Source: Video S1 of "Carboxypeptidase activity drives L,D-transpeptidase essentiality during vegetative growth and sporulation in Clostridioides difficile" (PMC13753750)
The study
The cell wall peptidoglycan of this anaerobic gut pathogen is crosslinked by two enzyme families, penicillin-binding proteins and L,D-transpeptidases (LDTs). The authors delete or deplete genes for LDTs and for D-alanyl-D-alanine carboxypeptidases, which trim the peptides used for crosslinking, and test growth, cell shape, wall chemistry and sporulation.

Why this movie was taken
It is the wild-type reference (strain R20291, no mutation, no drug treatment) for a set of time-lapse movies that also covers mutant strains. An overnight culture was diluted 1:100 into TY medium for 1 h, then spotted on a TY, 1% agarose pad sealed in a Gene Frame to keep it anaerobic, and filmed on a 37°C stage. Single-panel phase contrast: no fluorescent marker or stain; cells look dark on a grey background. About one image every 5 min, 70 frames; the printed clock (h:min:s) runs from 0:00:00 to 6:00:57. Scale bar 10 µm.

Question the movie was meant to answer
How do unmodified cells behave over about 6 h under these conditions, in number, shape, arrangement and integrity?

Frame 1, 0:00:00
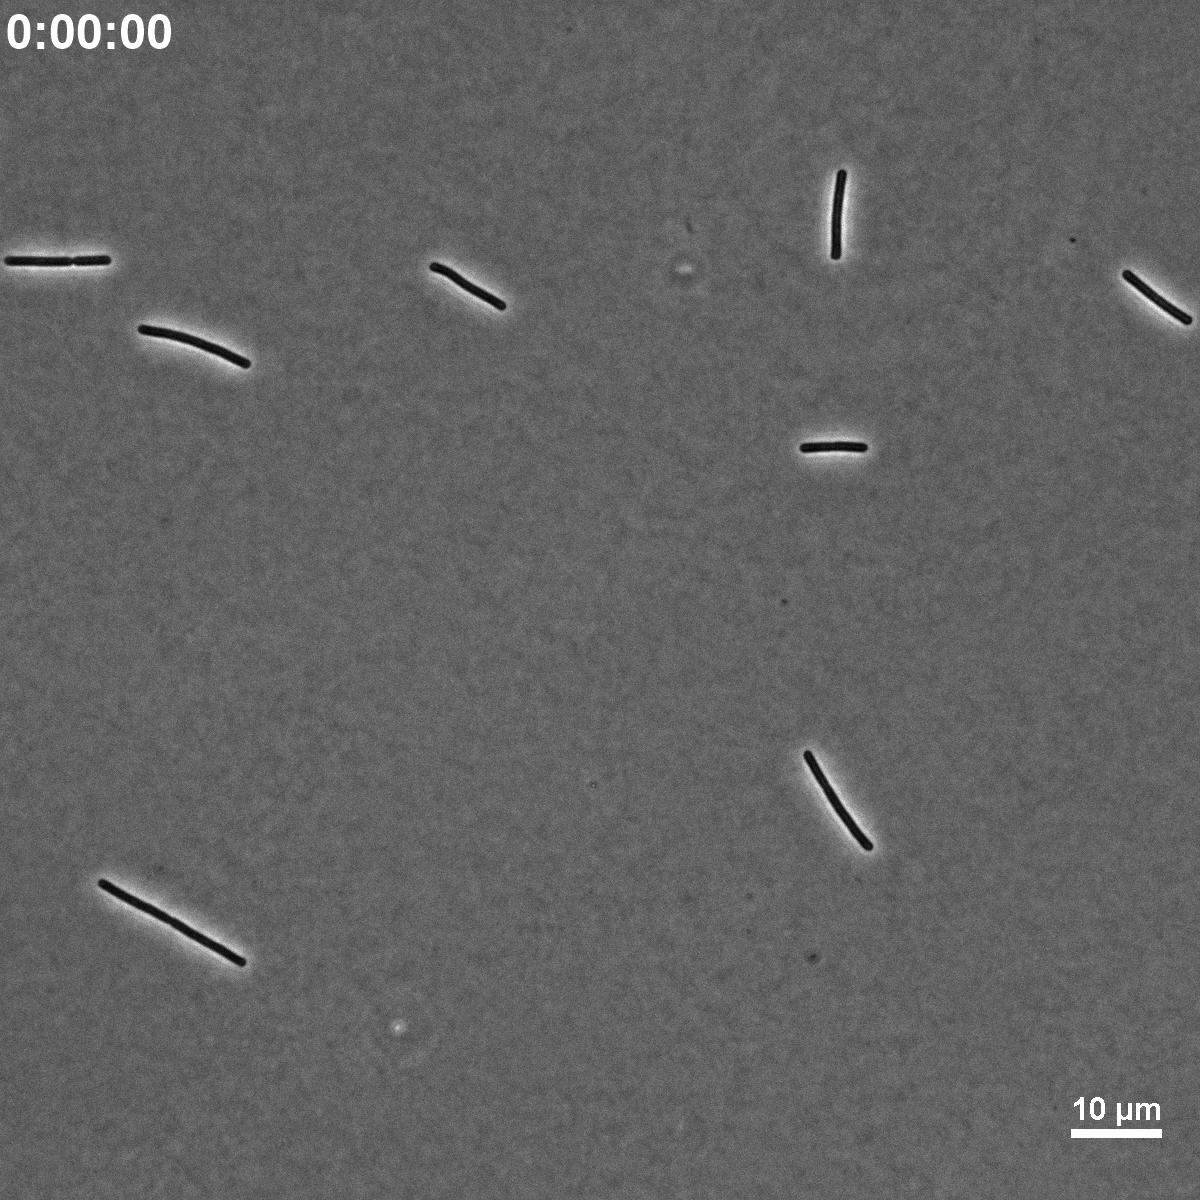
Clostridioides difficile holds its rod shape with a peptidoglycan wall: glycan strands tied together by short peptides, strong enough to resist turgor yet constantly cut and extended so the cell can lengthen. Penicillin-binding proteins make 4-3 crosslinks; L,D-transpeptidases make 3-3 crosslinks, which earlier work found to be unusually abundant in this species. D,D-carboxypeptidases trim pentapeptide stems to the tetrapeptides that LDTs use as donors. In a growing rod, insertion along the sidewall drives elongation, while the division machinery builds a septum that must then be split to free the daughters. This wild type, with all these enzymes intact, sets the standard for growth, shape, separation and lysis against which the mutants are judged.

At the start, the founders are intact and widely scattered: eight rods or rod pairs, uniformly phase-dark, so they have kept their dense cytoplasm, with even width and no bulges or ghosts. Lengths run from about 7 to 18 µm, as expected of cells at different points in the cycle. One rod has a clear gap off-centre, so two daughters there are nearly separated; the longest has a faint mid-length notch, possibly a septum. After an hour in fresh medium they are probably leaving stationary phase, but one frame cannot show growth.

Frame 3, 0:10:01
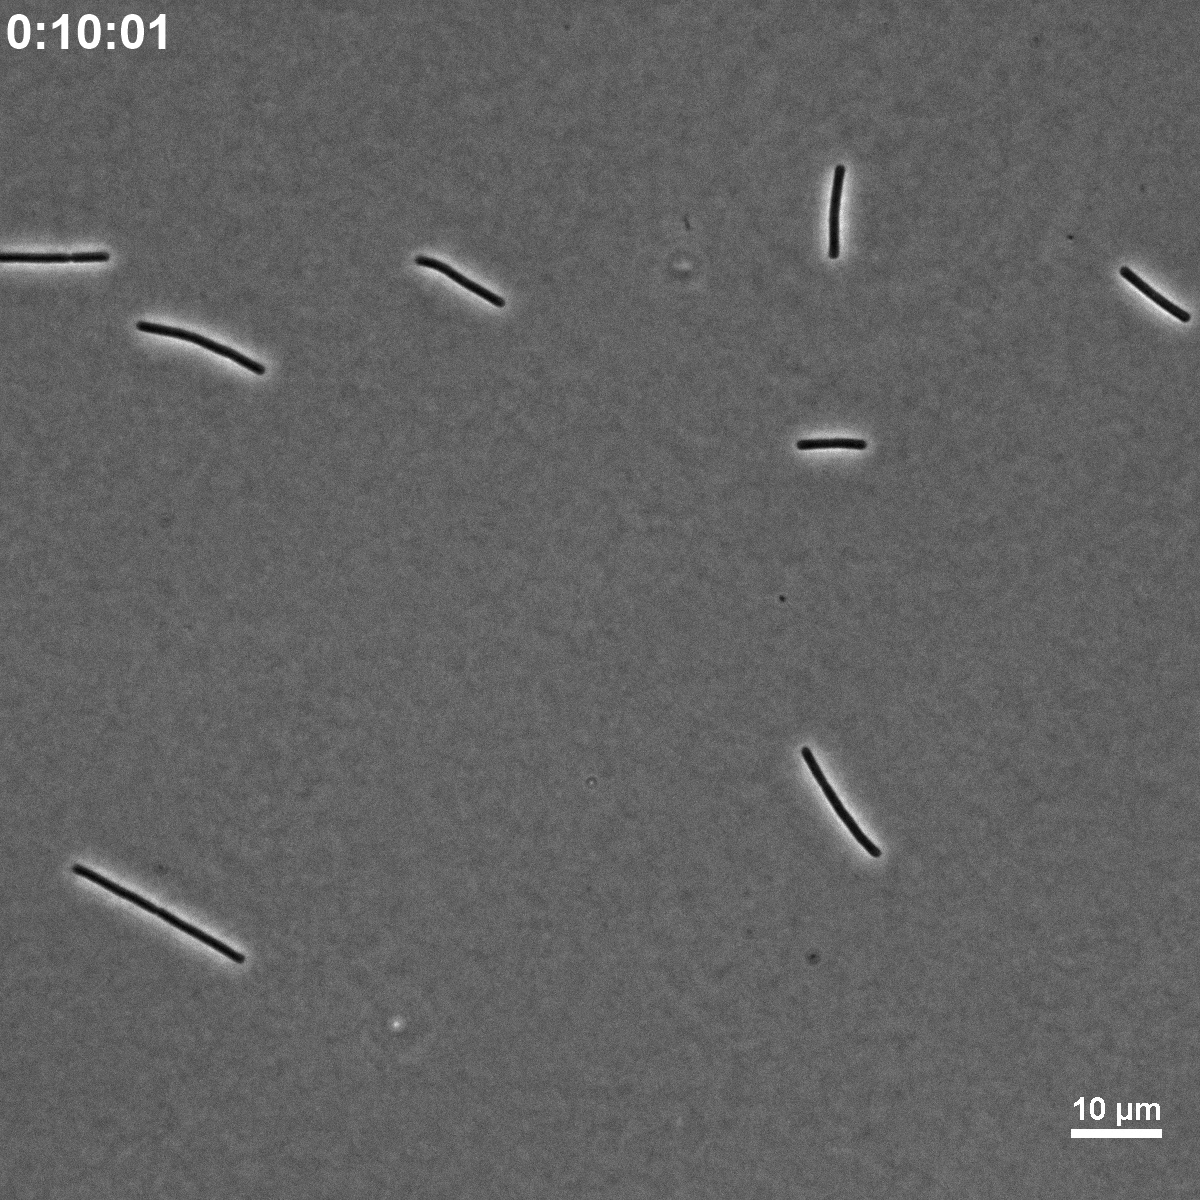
The founders are already elongating, though not in step. Over ten minutes the longest rod goes from about 18.5 to 21.3 µm and the gently curved rod also gains about 15%; its nearest single neighbour and the long rod across the field gain about 12%. If exponential, that implies doubling in roughly 50–60 minutes. The upright rod gains only about 4%, the shortest one 1–2%, and the one at the far edge nothing measurable, so cells probably leave lag at different times; differences in cell-cycle stage could contribute.

The faster cells lengthen without widening or bulging, so the wall is being cut and newly crosslinked along its length in balance with turgor. The contrast does not show which crosslinking enzymes do this. In several rods one end advances while the other barely moves, which probably reflects uneven grip on the agarose rather than growth at one pole.

The pair stays end to end across its gap, and no new separation appears. The longest rod keeps its faint mid-length notch while growing on both sides of it, which favours a septum forming in a cell that has not stopped elongating. All cells stay phase-dark and intact.

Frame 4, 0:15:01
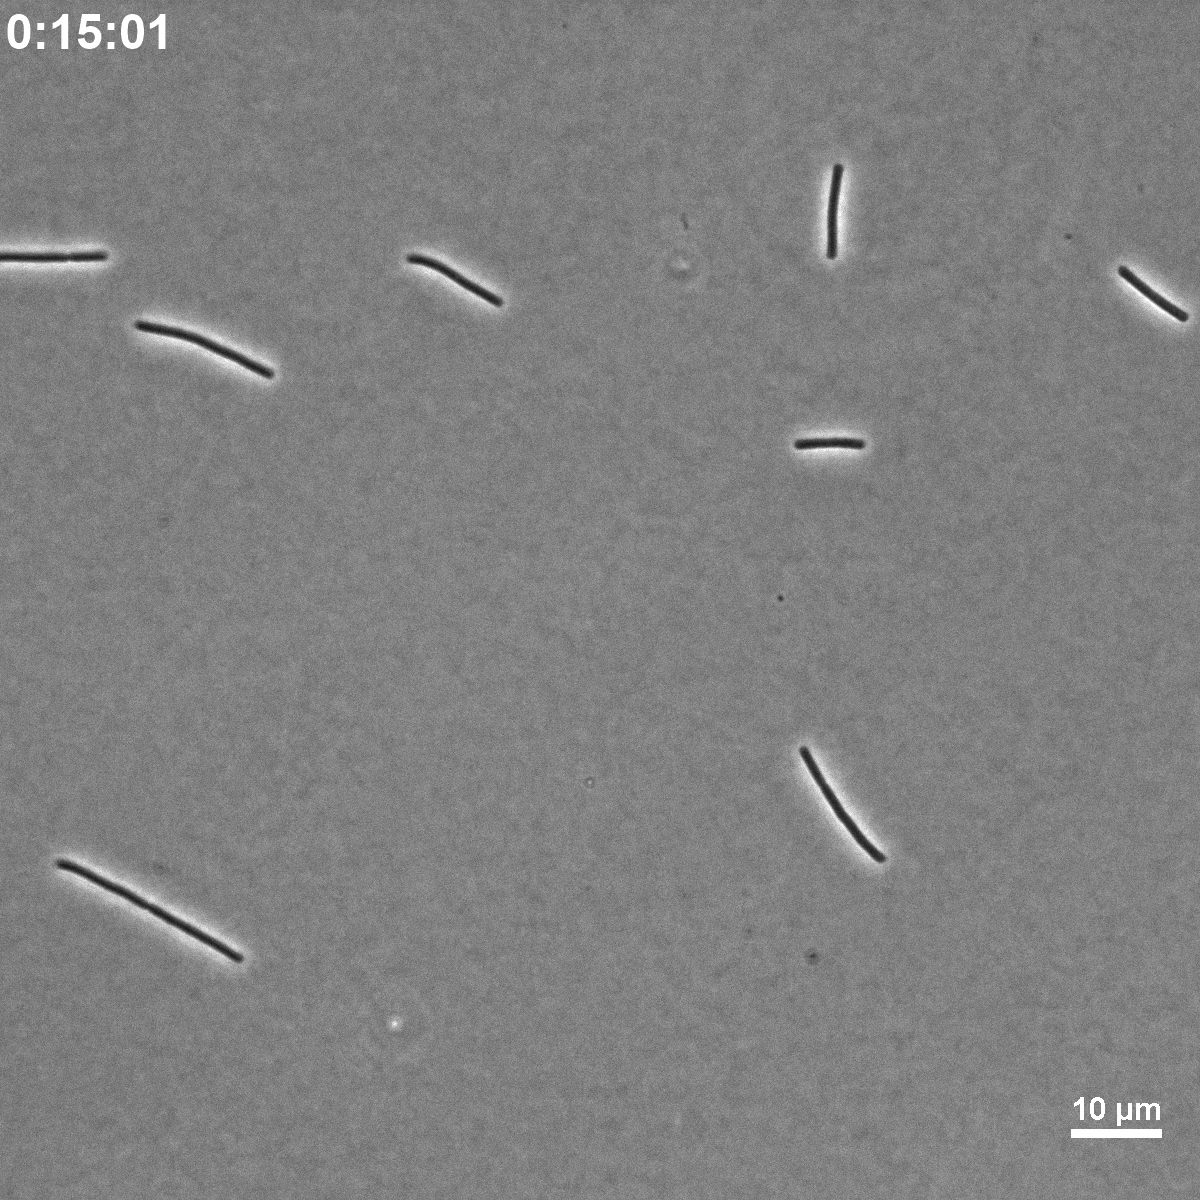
Elongation continues, perhaps a little faster, in the cells already growing. The longest rod goes from about 21 to 23 µm in five minutes. The curved rod, its single neighbour and the long rod on the opposite side of the field each gain about 6–7%, equivalent to doubling in roughly 45–60 minutes if exponential. That is close to the earlier estimate, so these cells have probably left lag and settled into steady wall synthesis.

The short and upright rods gain only about 1%, within measurement error, and the edge cell shows no measurable growth. The same cells lag in both intervals, which favours lasting differences in recovery from stationary phase over noise.

The longest rod still carries its shallow mid-length notch, so it is adding sidewall while a division site is probably being built; the long rod across the field has a similar faint mark well off-centre. Neither has parted, and the pair remains end to end. Width stays even, with no lysis; the cells' slightly paler look accompanies whole-field brightening, so it does not indicate cytoplasm loss.

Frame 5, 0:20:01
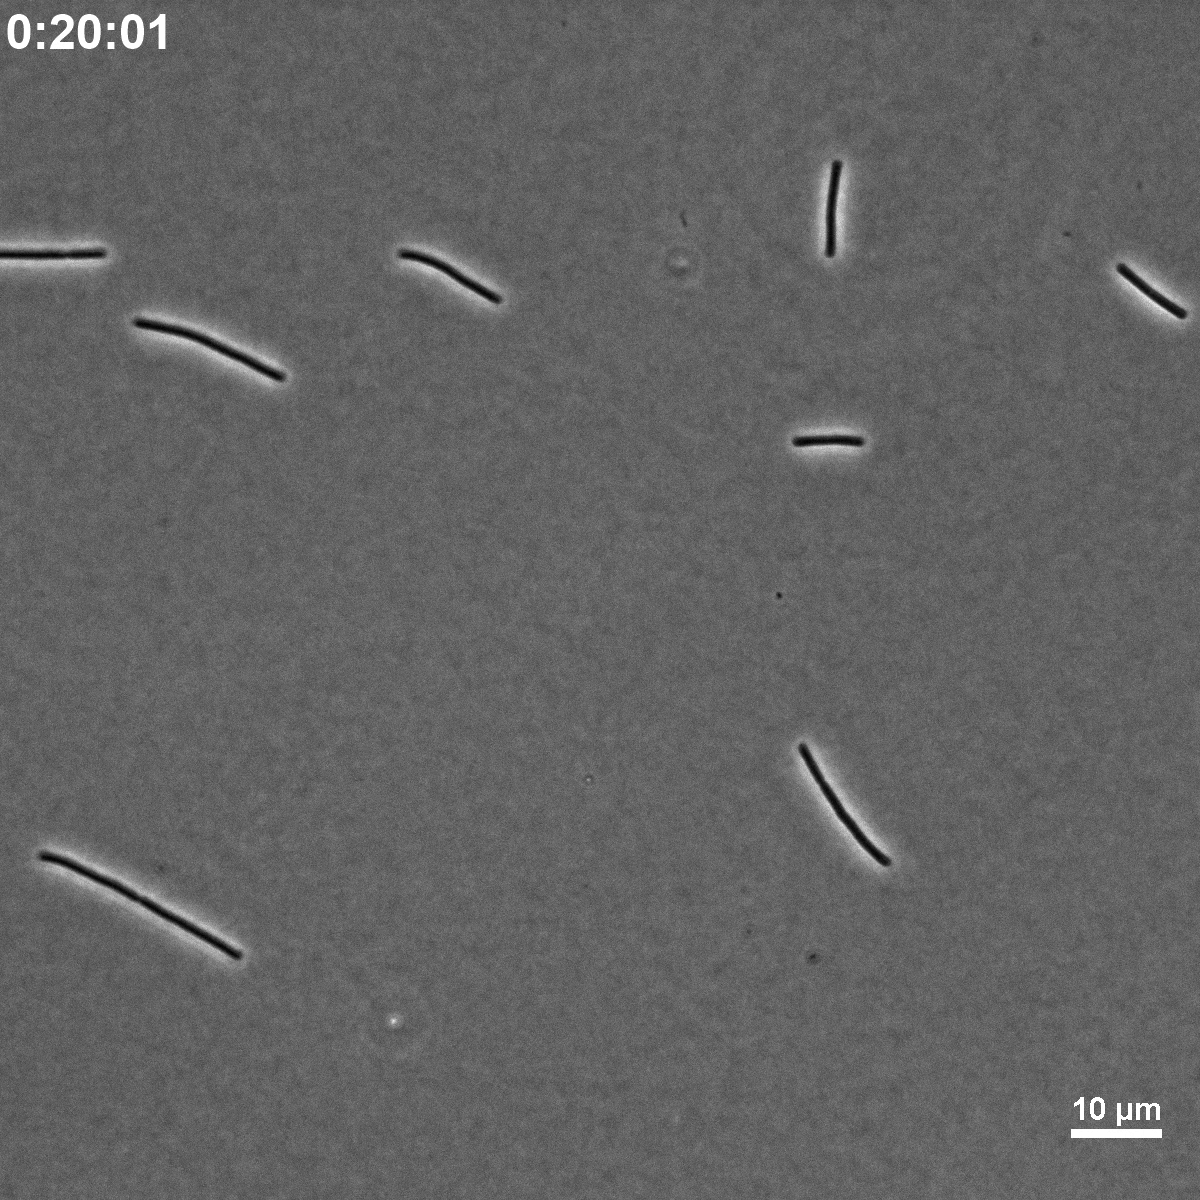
The longest rod is probably building a septum while still elongating. The faint notch present near its middle since the first frame is now clearer, as the rod grows from about 23 to 25 µm, though a slight focus change may help it show. The notch lies close to mid-length, as expected for a septum splitting the cell into equal daughters. Phase contrast cannot show whether a crosswall has closed, and the halves remain joined, so this is not yet separation.

The curved rod gains roughly 8%, the long rod across the field about 7% and the curved rod's neighbour about 4%, so the fast growers keep up their sidewall synthesis. The upright rod adds only about 2%, and the short rod and the edge cell nothing measurable. That third matching interval strengthens the case for unequal recovery from stationary phase, though it does not show the cause.

The older pair stays aligned across its gap. Every cell is intact and even in width; the darker look is field-wide, not denser cytoplasm.

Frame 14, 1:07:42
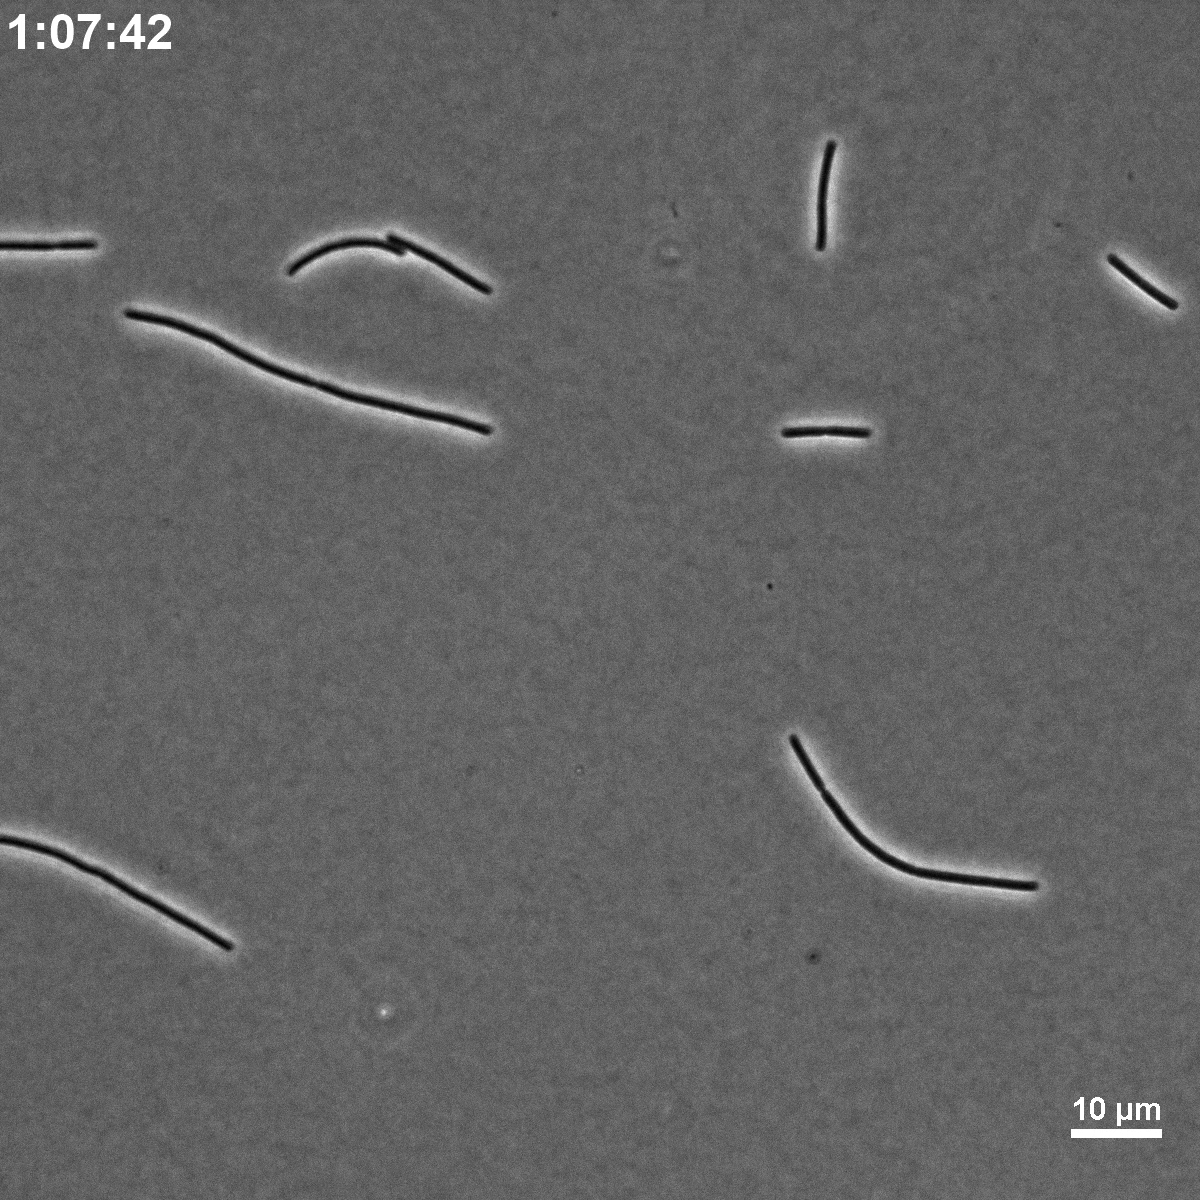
The fast growers have more than doubled their wall, and one has divided. The curved rod's neighbour grows from about 12 to 26 µm in total length. A kink appears near its middle at about 0:38 and opens into a gap by 0:43, and by 1:07 the new poles lie overlapped. The septum must have closed and its shared peptidoglycan been split, so continued elongation probably pushed the freed ends past each other.

The curved rod reaches about 42 µm from 17.5 with only a faint mid-length notch, possibly a septum; growth is outrunning visible separation. The rod across the field goes from about 16.5 to 34 µm. Its off-centre notch opened into a clear gap by about 0:38, and the two sides grow unequally: the short part by the stationary end goes only from about 4.6 to 7 µm while the rest more than doubles. Sisters joined at a septum can therefore recover at different rates. Overall doubling times are roughly 37–45 minutes. In each fast grower one end stays put, which uneven grip could explain, with slow growth near that end contributing in this rod.

The short rod gains about 27% and the upright one 14%; the pair's visible daughter creeps from about 4.0 to 4.3 µm, and the edge cell gains essentially nothing. The longest rod, now with a clear gap, has outgrown the field. Nothing visible bulges or lyses.

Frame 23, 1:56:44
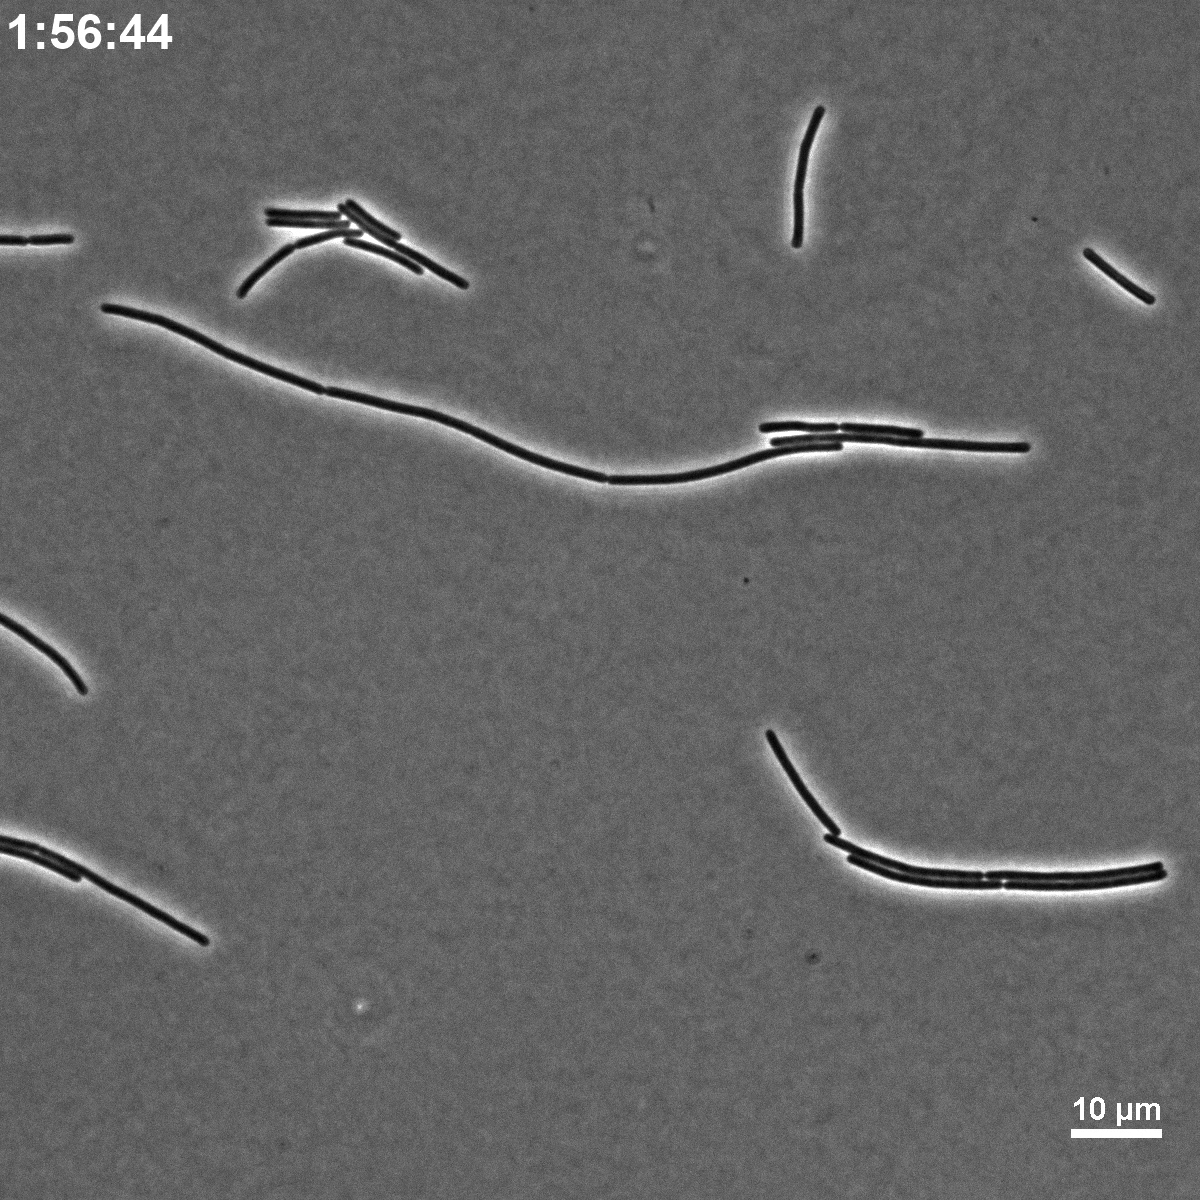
The fast growers are now in a repeated cycle of elongation, septation and delayed separation. The curved rod lengthens from 42 to about 112 µm (doubling in roughly 35 minutes) as a chain of 25–33 µm segments. Its leading tip met the short rod near 1:40 and slid alongside it; only by 1:57 has the end segment broken free and slipped back past its sister.

The rod across the field first parted near its middle, between 1:25 and 1:30, and its daughters slid side by side. Its older off-centre notch came apart only near the end, so visible constriction does not set the order of splitting; septal hydrolysis and growth-driven bending probably both matter.

The neighbour lineage separates more readily into a pack of about eight cells, each around 8 µm. The short rod has accelerated, reaching 17.5 µm with a clear mid-length gap. The upright rod gains about 30% and shows a first faint mark, splitting it into roughly 9.5 and 6 µm. At the field border the longest rod's lineage has become overlapping strands, and another growing strand has entered from outside since about 1:30. The edge cell hardly changes. Width stays even and nothing lyses, so rapid wall expansion keeps its integrity.

